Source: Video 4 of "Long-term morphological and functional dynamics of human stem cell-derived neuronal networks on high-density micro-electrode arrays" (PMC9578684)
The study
The authors grow neurons made from human iPSCs (iNGN-EGFP line, doxycycline-induced neurogenin-1/2) on electrode-array chips for about 3 months, with astrocyte-conditioned medium, and follow their morphology and electrical activity.

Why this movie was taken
To view structure and activity of the same area of one untreated culture together. Left: EGFP fluorescence (green), magnified from stitched 10x widefield images. Right: the same image overlaid with the firing-rate map from a full electrode scan (30 s per electrode; black none, blue medium, red maximum; colours are reportedly not normalised between days). Yellow squares cover about 7 x 7 electrodes (17.5 µm pitch). The centre label gives days post induction (dpi), 22 to 76. Imaging was roughly weekly, so many video frames are probably repeats or transitions. The thin bar is labelled 200 µm; the thick bar is unlabelled (probably 500 µm, as in the matching figure), and the two scales do not agree exactly.

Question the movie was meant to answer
How do the arrangement of the cells and the map of electrical activity compare over the weeks in culture?

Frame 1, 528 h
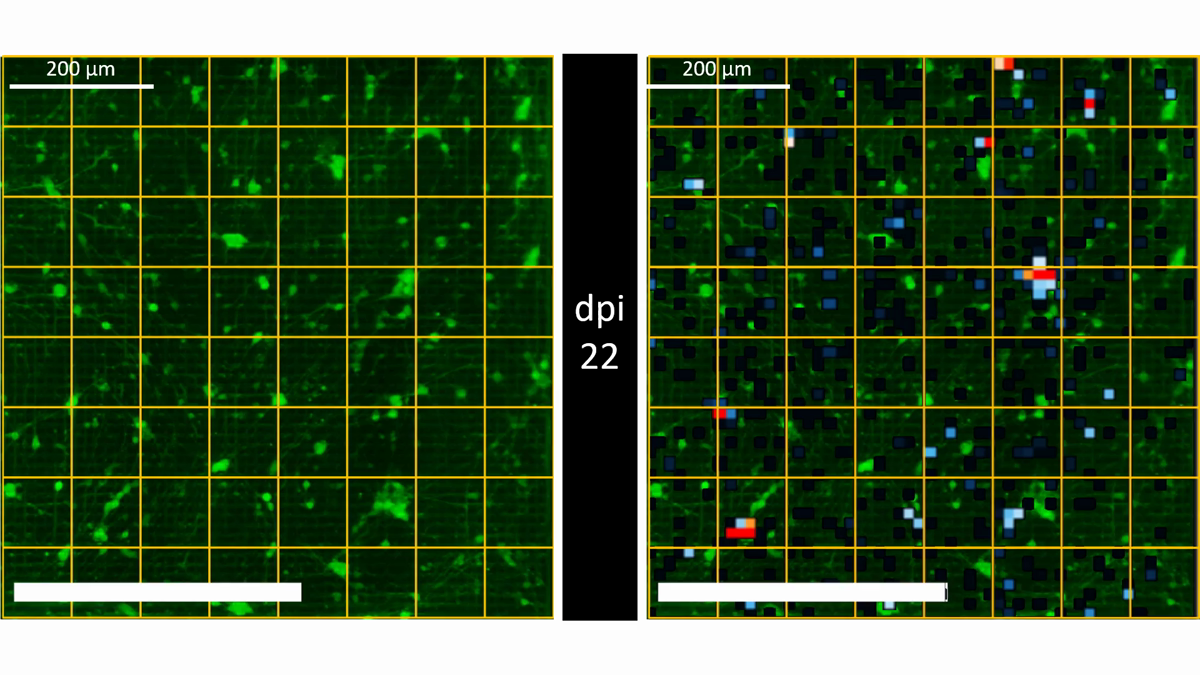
These are human neurons, converted from iPSCs by a pulse of neurogenin-1/2, which drives cells out of the cycle and into a neuronal fate within days. EGFP fills their somata and neurites. When a neuron fires, sodium current entering near the axon initial segment pulls down the extracellular voltage, so electrodes within tens of micrometres detect its spikes. Neurons may fire intrinsically or be driven through synapses, and a rate map alone cannot separate the two. Following one area for weeks tests whether activity tracks where the cell bodies sit as the culture reorganises.

At 22 dpi the neurons are still dispersed, mostly as single somata or small clumps joined by thin, faint neurites. Firing is sparse and patchy: a handful of high-rate sites, each spanning only a few electrodes, stand among silent or weakly active ones. That footprint suits one neuron or a small group. Two strong sites overlap elongated clumps, and a moderate one borders the large clump near the lower edge, yet many bright cells show little firing. EGFP therefore marks where neurons are, not which are excitable. Quiet cells may be immature or poorly coupled to the electrodes; active sites lacking a bright soma probably reflect axons or dim cells.

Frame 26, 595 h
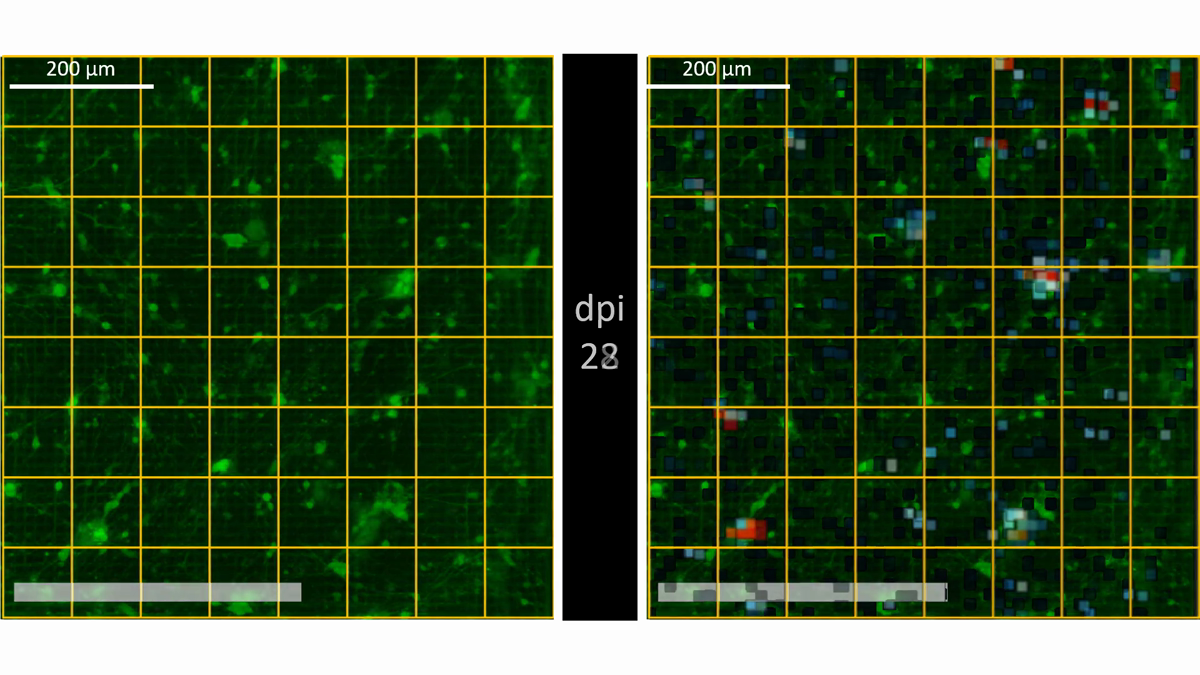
Neurons appear to be gathering into clumps by 28 dpi, with the strongest firing increasingly beside those clumps. This frame is a dissolve between the 22 and 28 dpi recordings, so its gradual change gives no rate, and faded single cells cannot be called lost.

The incoming image adds a rounded cluster at the foot of the elongated lower-left clump, another beside the bright cell above the centre, and hazier patches along the right side. Migration along neurites, or neurites contracting and pulling somata together, is the likely cause, since these neurons should no longer divide.

Several active sites persist close to their 22 dpi positions but cover more electrodes, notably at the lower-left cluster and the large lower clump. New activity accompanies the cluster above the centre and patches near the right edge. Probably more neurons are firing, or clustering has brought more somata and axon initial segments within electrode range. Unnormalised colours prevent rate comparisons.

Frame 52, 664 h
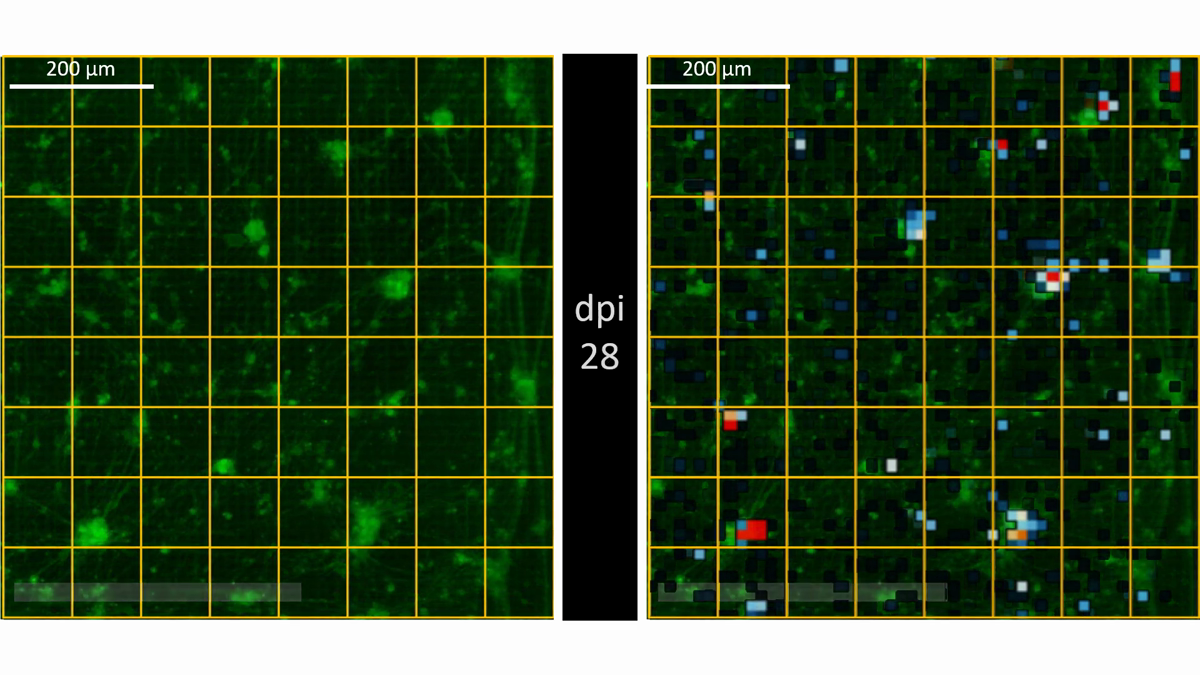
By 28 dpi the neurons have gathered into compact, spaced clusters, and most of the strong firing now maps onto them. With the dissolve nearly complete, the elongated lower-left clump has given way to a rounded cluster with thin neurites radiating from it. The haze along the right side resolves into clumps linked by long, parallel fibres, probably bundled neurites. Adhesion between cells and tension along such neurites could pull somata together. Fewer bright single cells remain between clusters, though some may have died rather than joined one.

I earlier described firing as beside the clumps, but many hotspots sit one or two electrodes to the same side of their cluster, so image misregistration is likelier than spikes arising mainly in axons.

Clustering alone does not ensure detectable firing: a bright cluster near the right edge is almost silent, while weaker scattered sites lie between clusters, perhaps axons or dim neurons.

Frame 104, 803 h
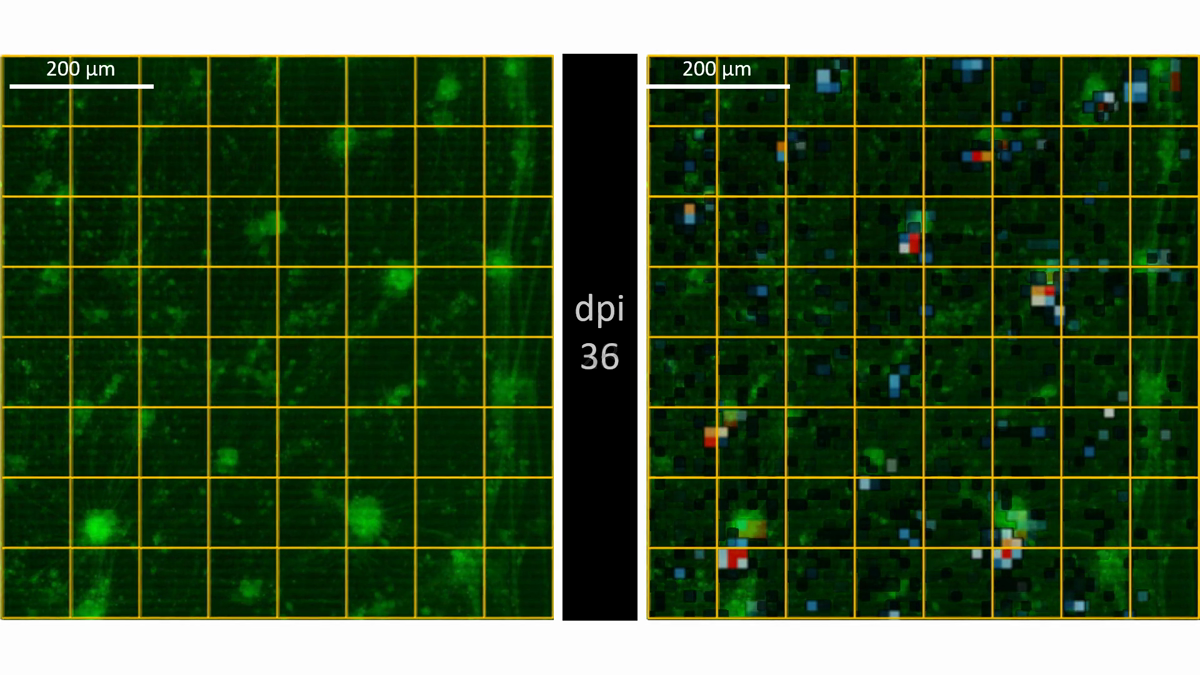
The neurons hold the clusters they had already built: through 36 dpi the main aggregates keep almost the same spacing, and most of them remain the strongest firing sites. The lower-right cluster has become rounder and more compact, as expected if somata adhere and pull together. Neurons have also gathered into brighter clumps near the lower edge, while the fibres on the right form a clearer tract, probably bundled neurites.

Hotspots that lay to one side of their clusters at 28 dpi now lie mostly below them, by two to three electrodes. Because several widely separated sites shift together, this strengthens the case for misregistration over migration or a moving spike source.

The cluster above the centre now has a top-rate core, perhaps because more of its neurons fire, though colours are unnormalised. The opposite happens at the upper clump on the right-hand tract: the patch of roughly ten electrodes that it showed at 28 dpi is fading without a replacement, although the clump itself stays bright. Its neurons may have lost electrode contact or drive. The newer lower clumps and the rest of the tract are quiet too, so dense somata or neurites still do not guarantee detectable spikes. Weak sites persist between clusters, but this late dissolve retains traces of 28 dpi.

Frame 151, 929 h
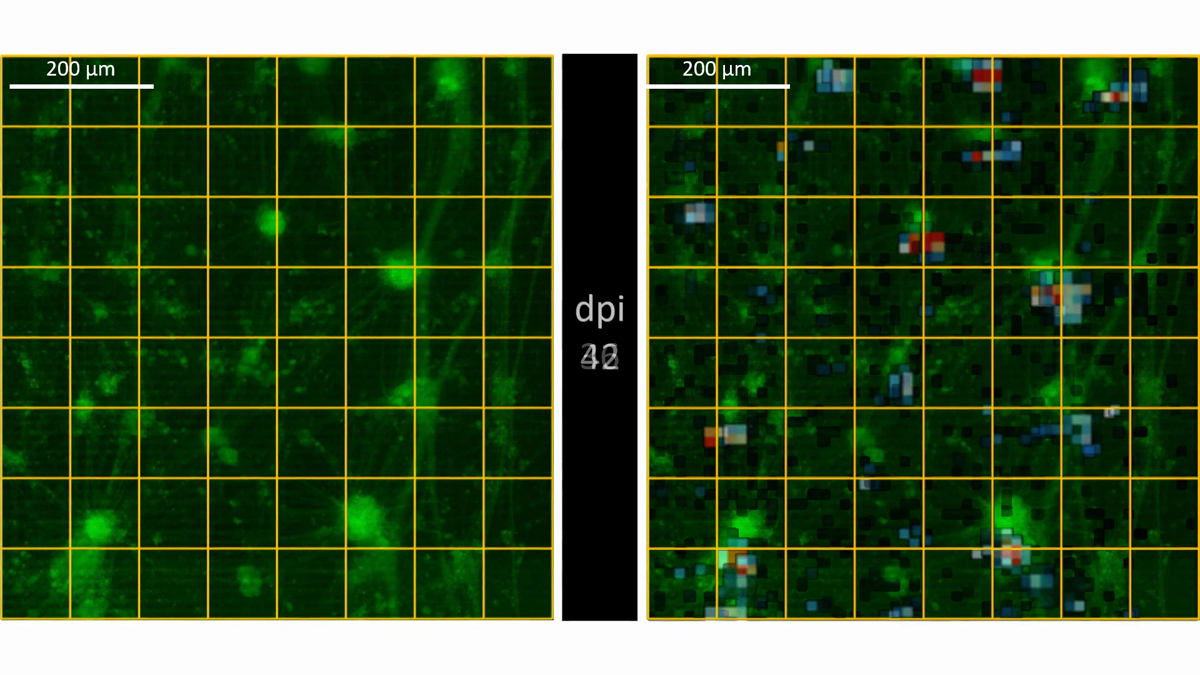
Neurons from the right edge of the field appear to be drawn inward as the clean 36 dpi map dissolves into 42 dpi. The clumps strung along the edge tract fade, while a broad tract comes up about seven electrodes (roughly 120 µm) nearer the centre. It runs from the upper-right cluster to the one right of centre and continues down past a denser clump level with one of the edge clumps. The authors' weekly cell tracks for this culture carry edge neurons to these places, so displacement explains the change better than cell loss. A bundle under tension that slips from its attachments would carry its clumps with it; in other cultures straight bundled neurites and soma clustering also go together (PMC3222678). Elsewhere the cluster above the centre is rounder and the lower-left mass is enlarging.

The 36 dpi map kept scattered weak sites between clusters, so these were not just 28 dpi remnants, and left the edge clumps silent.

The established clusters still fire. Their wider hotspots are partly an overlap of two maps, since several spread to the same side, so they do not prove recruitment. Better evidence is the new active patch beside the denser clump on the tract and firing under the lower-left mass, which suggests that gathered neurons are becoming detectable or more excitable. Most of the tract stays quiet, perhaps because axonal spikes are small or the bundles are lifted off the electrodes.

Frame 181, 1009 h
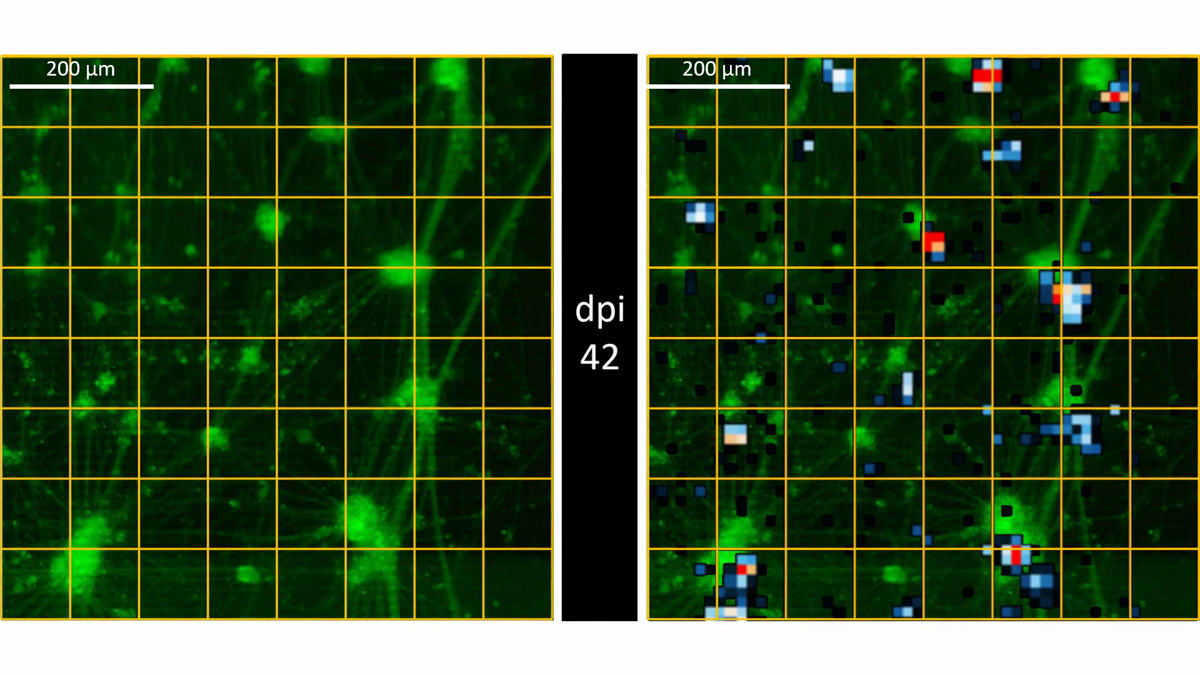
By 42 dpi the neurons have formed a network of dense clusters joined by straight neurite cables, and firing is more concentrated at the clusters. With the 36 dpi image gone, the former edge clumps are accounted for inside the field. The upper one has joined the cluster right of centre, the middle one has become the clump on the tract, and the lowest now sits as a lobe under the lower-right cluster, with a small active patch of its own. A taut diagonal bundle still links the edge to the tract clump. Straight bundles fit neurites adhering and pulling, although the images report position, not force. The lower-left neurons form a single broad mass, and the lower-right cluster sends out radiating neurites.

Scattered firing has thinned: active electrodes away from the larger patches fall from about 50 at 36 dpi to about 20, while patches of six or more electrodes rise from three to nine. Isolated neurons have probably joined clusters or lost contact, though rescaled colours could hide some weak sites. The hotspot above the centre is only a few electrodes across, so its earlier widening was overlap, whereas the patches right of centre and by the tract clump persist in the clean map. Nearly all hotspots sit one to three electrodes below and to the right of a cluster; correcting that shared shift would put the tract patch on its clump. The cables themselves remain largely silent, which probably reflects small axonal spikes or poor electrode contact rather than absent conduction.

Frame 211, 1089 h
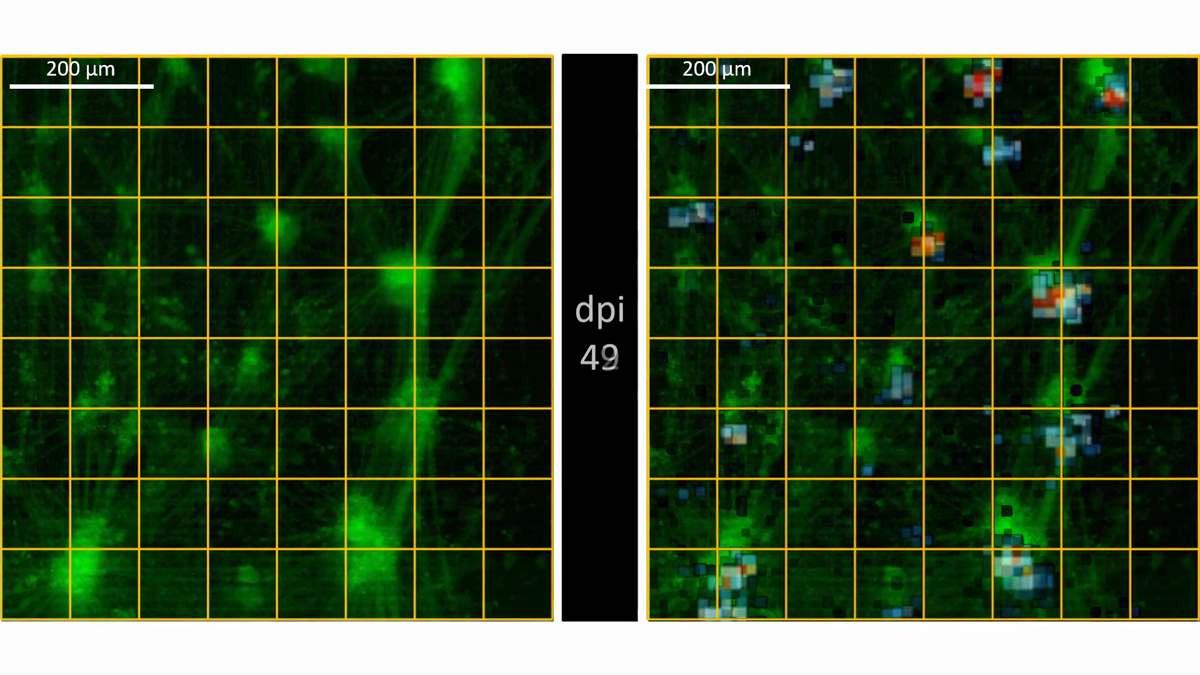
The network's layout is nearly holding between 42 and 49 dpi: most dense neuronal clusters persist in place and remain the main firing sites, so the pull of the neurite cables on them is probably close to balance. The exception is the lower-right cluster, whose two lobes are giving way to one broader body, as expected if the clump drawn in from the edge is merging with it. The lower clusters have softer edges and wider halos, which could mean somata and neurites piling up in depth, but overlap of two images or a focus difference would look the same. Small bright cells and clumps between clusters fade, including the isolated clump near the lower edge, and the long right-hand diagonal bundle becomes less distinct. Blur and the unfinished dissolve prevent calling these losses.

The incoming hotspots sit one to two electrodes to the left of the old ones at several distant clusters, again pointing to registration rather than moving spike sources. Their apparent broadening is therefore partly overlap. Many of the faintest sites between clusters are fading without obvious replacements, suggesting that detectable firing is becoming more confined to clusters; the clean 49 dpi map must confirm this.

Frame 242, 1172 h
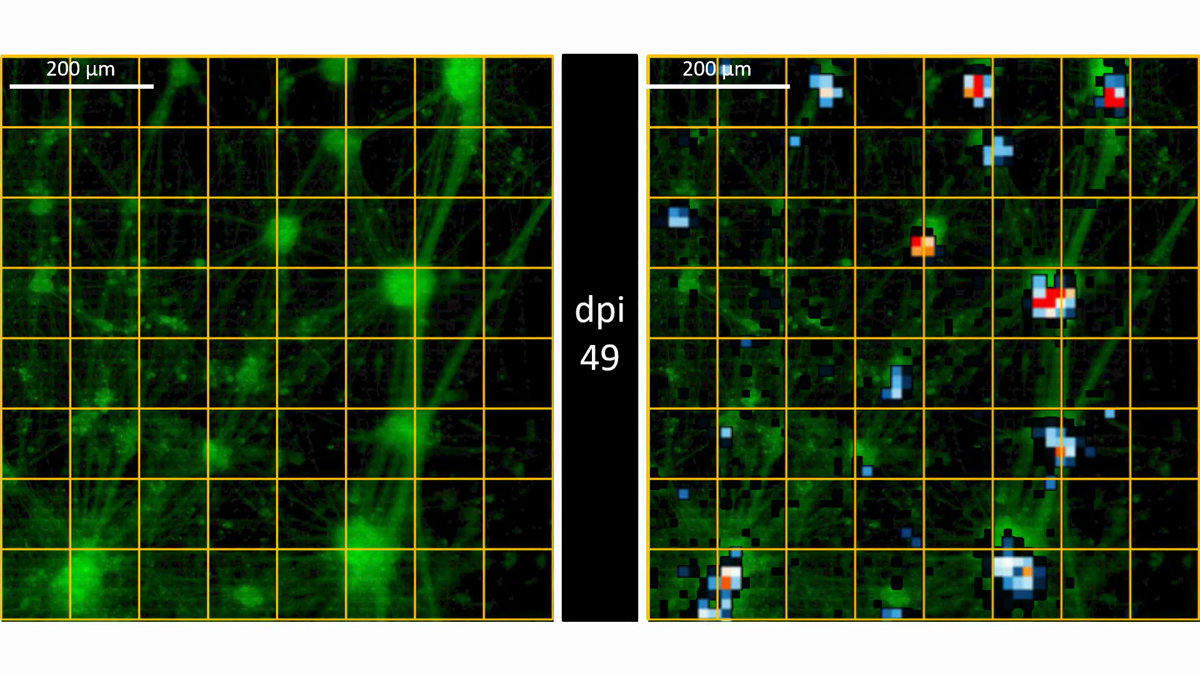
By 49 dpi the neurons form a network of dense clusters, and most detectable firing lies at them. Allowing for the shared offset, about 90% of the strongly firing electrodes fall on the brightest tenth of the EGFP area, against about two-thirds at 42 dpi and under a third at 22 dpi. The thinning between clusters is narrower than it looked: the faintest sites drop from about 50 to 15 electrodes, but some 20 more active scattered ones remain, as at 42 dpi. A changed detection threshold could explain the loss of the faintest.

The lower-right cluster is now one broad body, and both lower clusters keep wider halos than at 42 dpi, from radiating neurites and perhaps piled-up somata. The cluster right of centre is as sharp as before or sharper, so defocus alone is unlikely. The long right-hand bundle and the isolated lower clump both persist, the clump with weak firing just below it.

The tract clump has slipped some 30 µm toward the lower-right cluster, relative to small clumps that stay put, and now nearly coincides with its hotspot. Firing rate does not simply follow cluster size: the modest cluster above the centre has a top-rate site, while the larger lower-right cluster is mostly moderate. Excitability, synaptic drive or electrode contact probably differ. The cables stay largely silent.

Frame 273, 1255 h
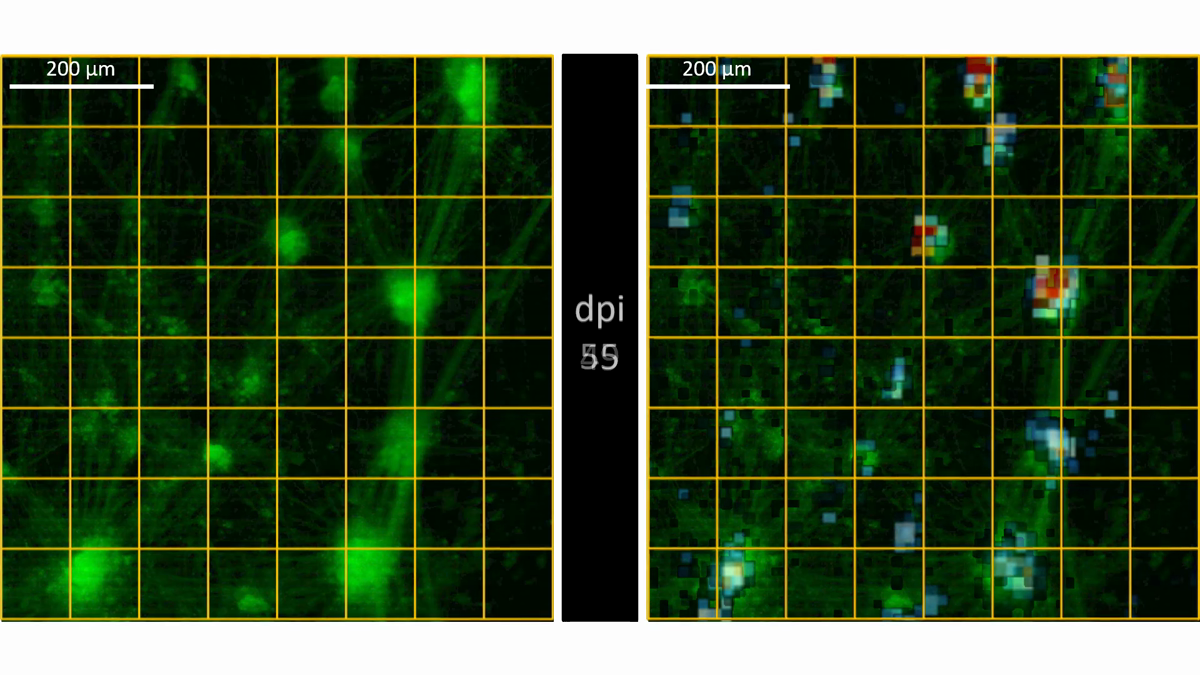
The neurons keep the cluster network they had built by 49 dpi, and the same clusters remain the main firing sites as the 55 dpi recording dissolves in. Adhesion and cable tension probably still hold most of them in place. The hotspots at the upper clusters and the one right of centre gain electrodes mainly on their upper side, while the cell image shifts slightly the other way. Registration probably accounts for much of this change, and the broader hotspots are partly overlap.

Two gains are harder to explain that way. Firing appears directly on the small, increasingly distinct clump left of centre, and a patch several electrodes wide strengthens between the two large lower clusters, where only weak sites lay before. That patch has no bright cluster, so dim neurons or a well-coupled axon probably supply it. It also shows that firing is not confined to clusters. The tract clump looks drawn out toward the lower-right cluster. Two outlines blended in one frame would give this if the clump is still moving that way.

